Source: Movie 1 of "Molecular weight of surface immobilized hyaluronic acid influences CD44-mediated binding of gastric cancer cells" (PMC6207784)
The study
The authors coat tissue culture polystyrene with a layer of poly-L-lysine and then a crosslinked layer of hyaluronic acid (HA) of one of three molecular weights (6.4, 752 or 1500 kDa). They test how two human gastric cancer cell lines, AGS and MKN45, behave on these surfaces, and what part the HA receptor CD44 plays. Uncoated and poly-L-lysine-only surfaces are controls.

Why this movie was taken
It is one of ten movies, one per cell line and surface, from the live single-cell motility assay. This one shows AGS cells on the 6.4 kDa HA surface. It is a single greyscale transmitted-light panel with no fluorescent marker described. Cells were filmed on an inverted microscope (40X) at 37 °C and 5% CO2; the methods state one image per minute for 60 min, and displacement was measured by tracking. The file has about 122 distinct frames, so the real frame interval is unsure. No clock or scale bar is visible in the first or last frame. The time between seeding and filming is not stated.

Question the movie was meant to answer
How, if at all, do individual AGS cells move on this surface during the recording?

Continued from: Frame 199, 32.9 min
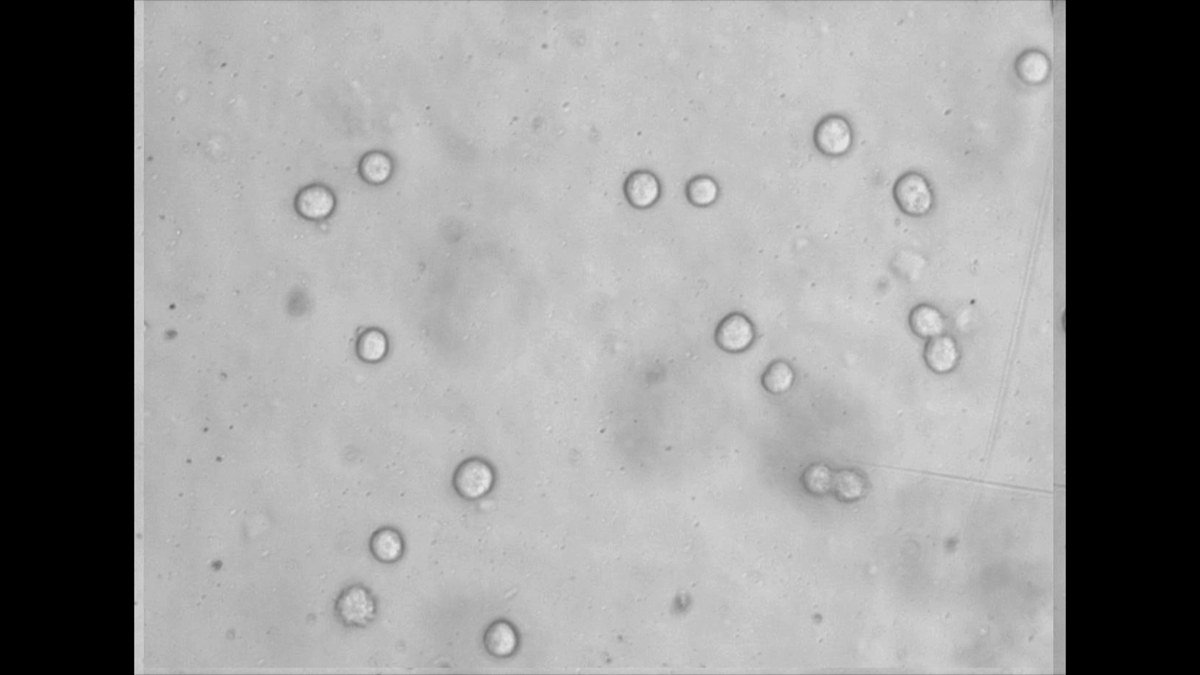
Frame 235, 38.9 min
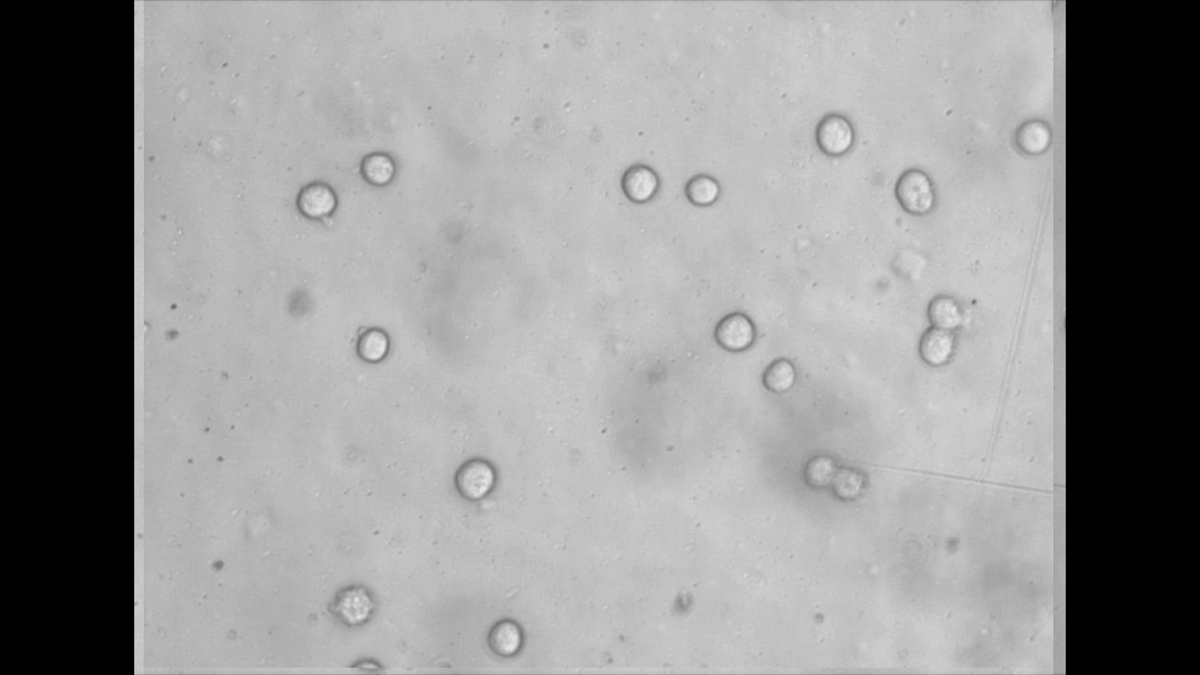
Two recently mobile AGS cells are now held very differently, which moves me partly back from the shared pulse I invoked last time. The right-edge cell slides about one and three-quarter diameters, stops by 35.9 min beside the scratch, and then creeps slightly backward. The lower traveller meanwhile curves almost against the spiky resident, slows to about a quarter-diameter per minute by 37.9 min, then jumps over a diameter to the field's lower edge. Their slow phases overlap, but only one is released, so something local must add to any common current: adhesion, CD44–HA or otherwise, snagging on the scratch, or uneven flow. The close pass again leaves no junction.

The newly landed doublet stays joined and in place, apart from a small early pivot, so it has probably been caught, perhaps at the scratch's end. The resident pair rotates about 35° and edges slightly upstream. Local eddies could do this; no lamellipodium suggests crawling. No cell flattens, but the upper-right cell above the pair is no longer round: its long axis now exceeds its short axis by about a fifth.

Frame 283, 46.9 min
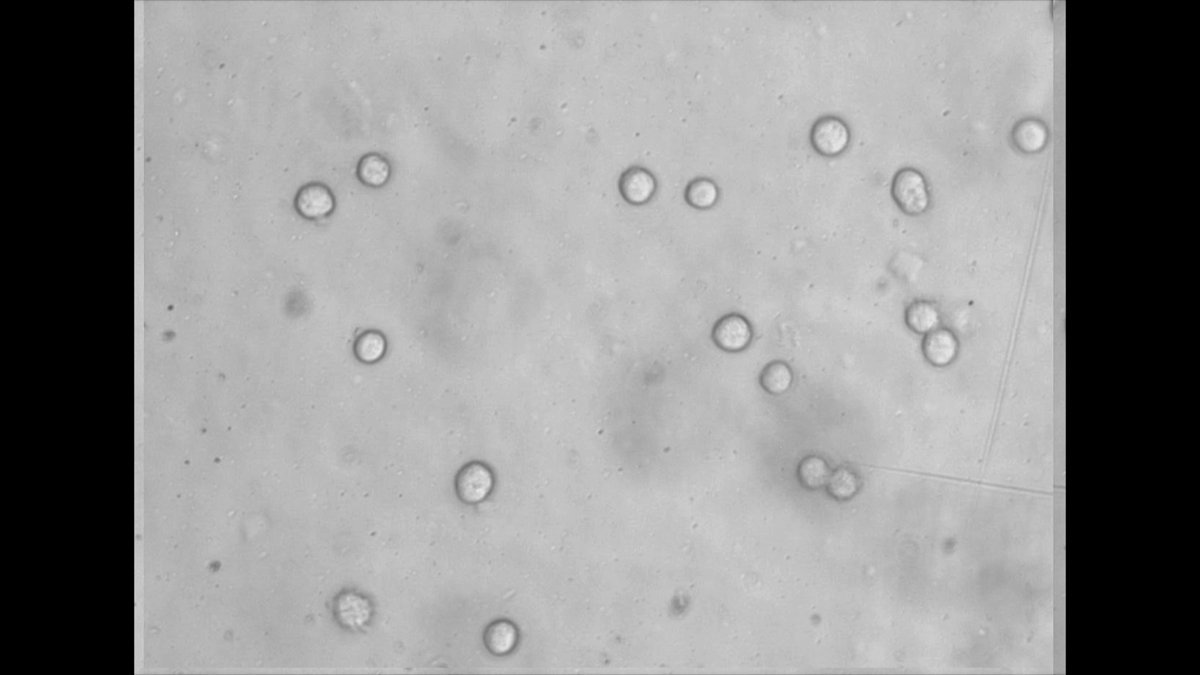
With the last downstream traveller gone by 40.2 min, the AGS cells left on the HA are held ones, and most stay in place relative to fixed surface marks. The current has not clearly stopped: from about 43 min a faint granular body, perhaps cell debris, drifts several cell radii downstream past the large central cell, which does not follow. That supports real tethering, though the debris may lie higher, in faster fluid, and the bonds responsible are not shown.

The resident pair shows how compliant this hold is. Its upper cell swings about 40° around the lower one, mostly after 43 min, while the lower cell barely shifts. The lower cell is probably the better anchored, with weak flow or rolling turning its partner. The upper cell's margin roughens during the swing, but without a lamellipodium, so active crawling is unlikely. The newer doublet stays joined and nearly still.

The upper-right cell goes on elongating along a fixed axis, its length now about 1.27 times its width, and its upstream end edges forward. A fixed axis argues against rolling, and flow should not push a cell upstream, so slow cortical remodelling is more likely. Staying unspread for 47 min says little about HA, as AGS cells on uncoated plastic or poly-L-lysine are also unspread by then.

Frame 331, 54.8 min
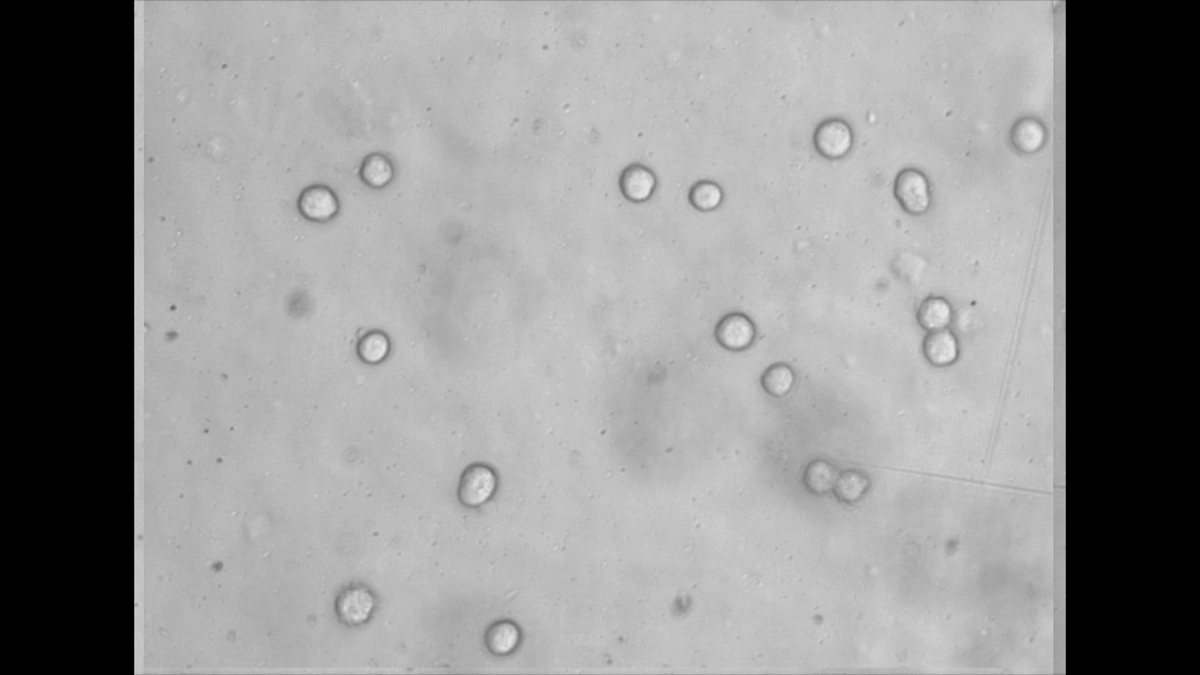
Every resident AGS cell is still held, and none leaves, although the medium keeps moving. The granular body drifts about another one and a half cell diameters, past the smaller central cell, before it fades by 53.5 min, and a small bright particle enters from upstream. Both suggest the current persists, so the cells' stillness again points to tethering, though either particle could lie higher, in faster fluid. A cell on uncoated plastic stays put just as long, so such a hold does not by itself show CD44–HA binding.

The held cells still have slack. In the resident pair, the upper cell swings another 20° or so around its nearly fixed partner. Its margin is spiky from about 48 to 51 min and mostly smooth by 54.8 min, again suggesting reversible projections, though rotation or focus could contribute. The older spiky cell rocks back and forth by a fraction of its diameter, and the newer doublet edges slightly downstream while joined.

The lower single cell is now lengthening too, about 1.2 times as long as wide, along a different axis from the upper-right cell. Its lower end advances by a few hundredths of a diameter while its opposite end hardly moves. This slow, steady shape change could be early polarisation; there is still no lamellipodium.

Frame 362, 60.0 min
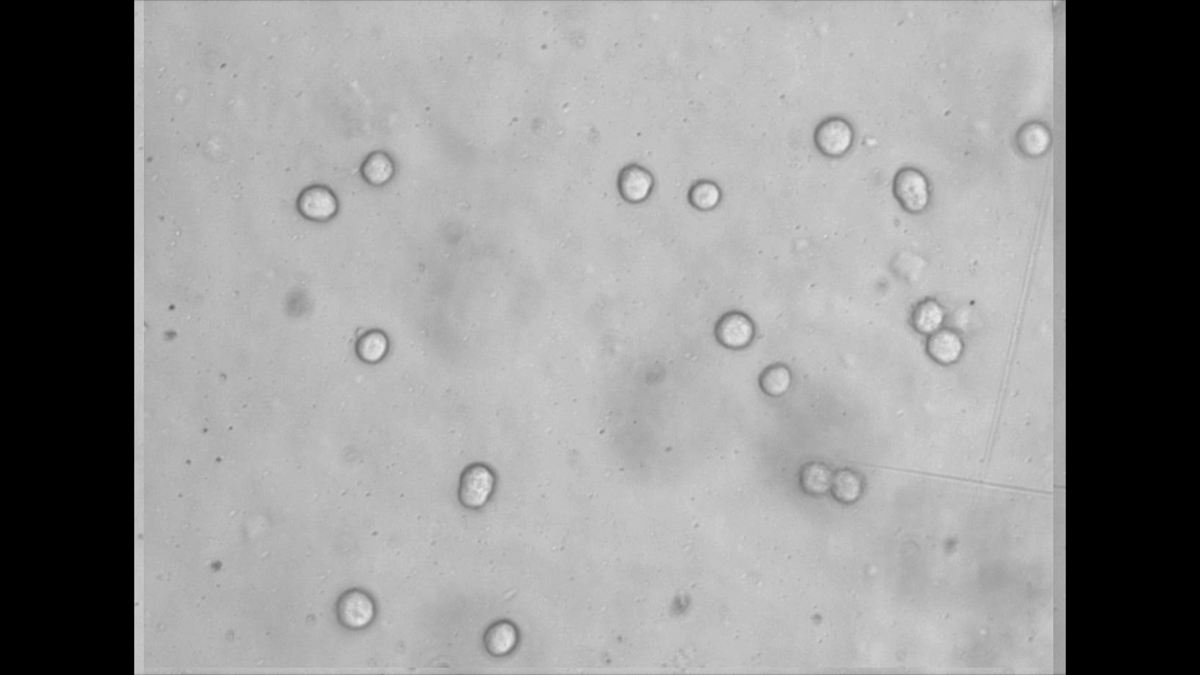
The AGS cells end the hour unspread on the HA layer, with every resident still held, but not all are as round as they began. The lower single cell is now about 1.23 times as long as wide and the upper-right one about 1.26, each along an axis it has kept. Over the last 25 min or so the lower cell's centre has also crept about 0.15 of its diameter along the way it lengthens. If it is 15 µm wide, that is about 5 µm per hour, close to the 4–5 µm per hour reported for pancreatic carcinoma cells on short HA chains (PMC3419250). It could be the start of active motility, though weak flow could also ease the cell along.

The touching pair turns another 20° or so, mostly between 55.7 and 57.5 min. The lower cell shifts too, by about an eighth of a diameter, so its hold is not rigid. The upper cell's margin roughens again during the turn, while the older spiky cell becomes smooth by 60.0 min. That again fits reversible projections, though rotation could contribute. The right-edge cell shifts about a quarter-diameter, then stops.

The small bright particle near the upper-right group creeps only about two-thirds of a diameter in 5 min. If it lies near the surface, flow there is now weak, so the cells' stillness is soft evidence for tethering.

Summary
AGS cells settle on the HA layer as rounded cells that hold on without flattening. CD44–HA bonds may supply that grip, but nothing here identifies them, and AGS cells filmed on uncoated plastic and poly-L-lysine are just as round after an hour. Six cells are clear at 0.0 min; others arrive over the next few minutes, some carried by a current. From about 6 to 39 min, mobile cells slide, pause and slide again, at up to about 1.7 diameters per minute: the spiky traveller leaves by 20.9 min, and the last downstream traveller by 40.2 min. Pauses that differ between cells suggest local holding and release, although uneven flow, snagging or different heights above the surface could contribute. From 40 to 60 min, the remaining cells only rock, pivot or shift slightly. Weakening flow may explain part of this calm. The touching pair turns repeatedly but stays joined, and a doublet has settled by 32.9 min. At 60.0 min the cells are still unspread, and two have slowly become oval.

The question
The movie answers it partly. Individual AGS cells move in two ways: a few travel many diameters downstream, probably passively, while most rock or creep near one place. I saw no lamellipodium, trailing tail or sustained crawling over a cell diameter. The 3.0–4.0 and 16–20.9 min intervals best show transport too fast for crawling. Slow active movement is not excluded: the lower single cell creeps about 0.15 of a diameter in the last 25 min or so, roughly 5 µm per hour if it is 15 µm wide. That is near the speed reported for pancreatic carcinoma cells on short HA chains (PMC3419250), so an hour is short for this assay, and tracked displacement would mix drift with motility. On uncoated plastic AGS cells also slide, stop and stay held, and on poly-L-lysine joined pairs pivot in place and margins turn from spiky to smooth. These behaviours therefore do not need HA, and without CD44 blocking this movie cannot assign them to 6.4 kDa HA or CD44.

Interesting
First, cell margins switch between spiky and smooth; the older spiky cell is rough at 38.9 min but smooth at 60.0 min. Reversible blebs or microvillus-like projections could probe the surface, or report stress. I am confident of the change, less so of its cause. Membrane and F-actin labels, with a viability dye and myosin inhibition, would help distinguish these.

Second, two initially round residents elongate gradually, the upper-right one from about 20–25 min and the lower single one from about 35 min, to about 1.25 times as long as wide. Each keeps its own axis, so rolling is unlikely, and one edges upstream, so flow alone is too. A held cell on uncoated plastic turns oval in the same way, so this is probably not specific to HA. I am confident of the shape change and unsure of its meaning: early polarisation, cortical deformation or preparation for division. Longer filming with actin and adhesion markers would test it.

Third, the pair's cell–cell contact outlasts its repeated turning on the HA. I am confident it persists, but only tentatively infer that it is stronger than surface attachment. E-cadherin blocking or calcium removal, CD44 blocking and calibrated flow would compare the two.

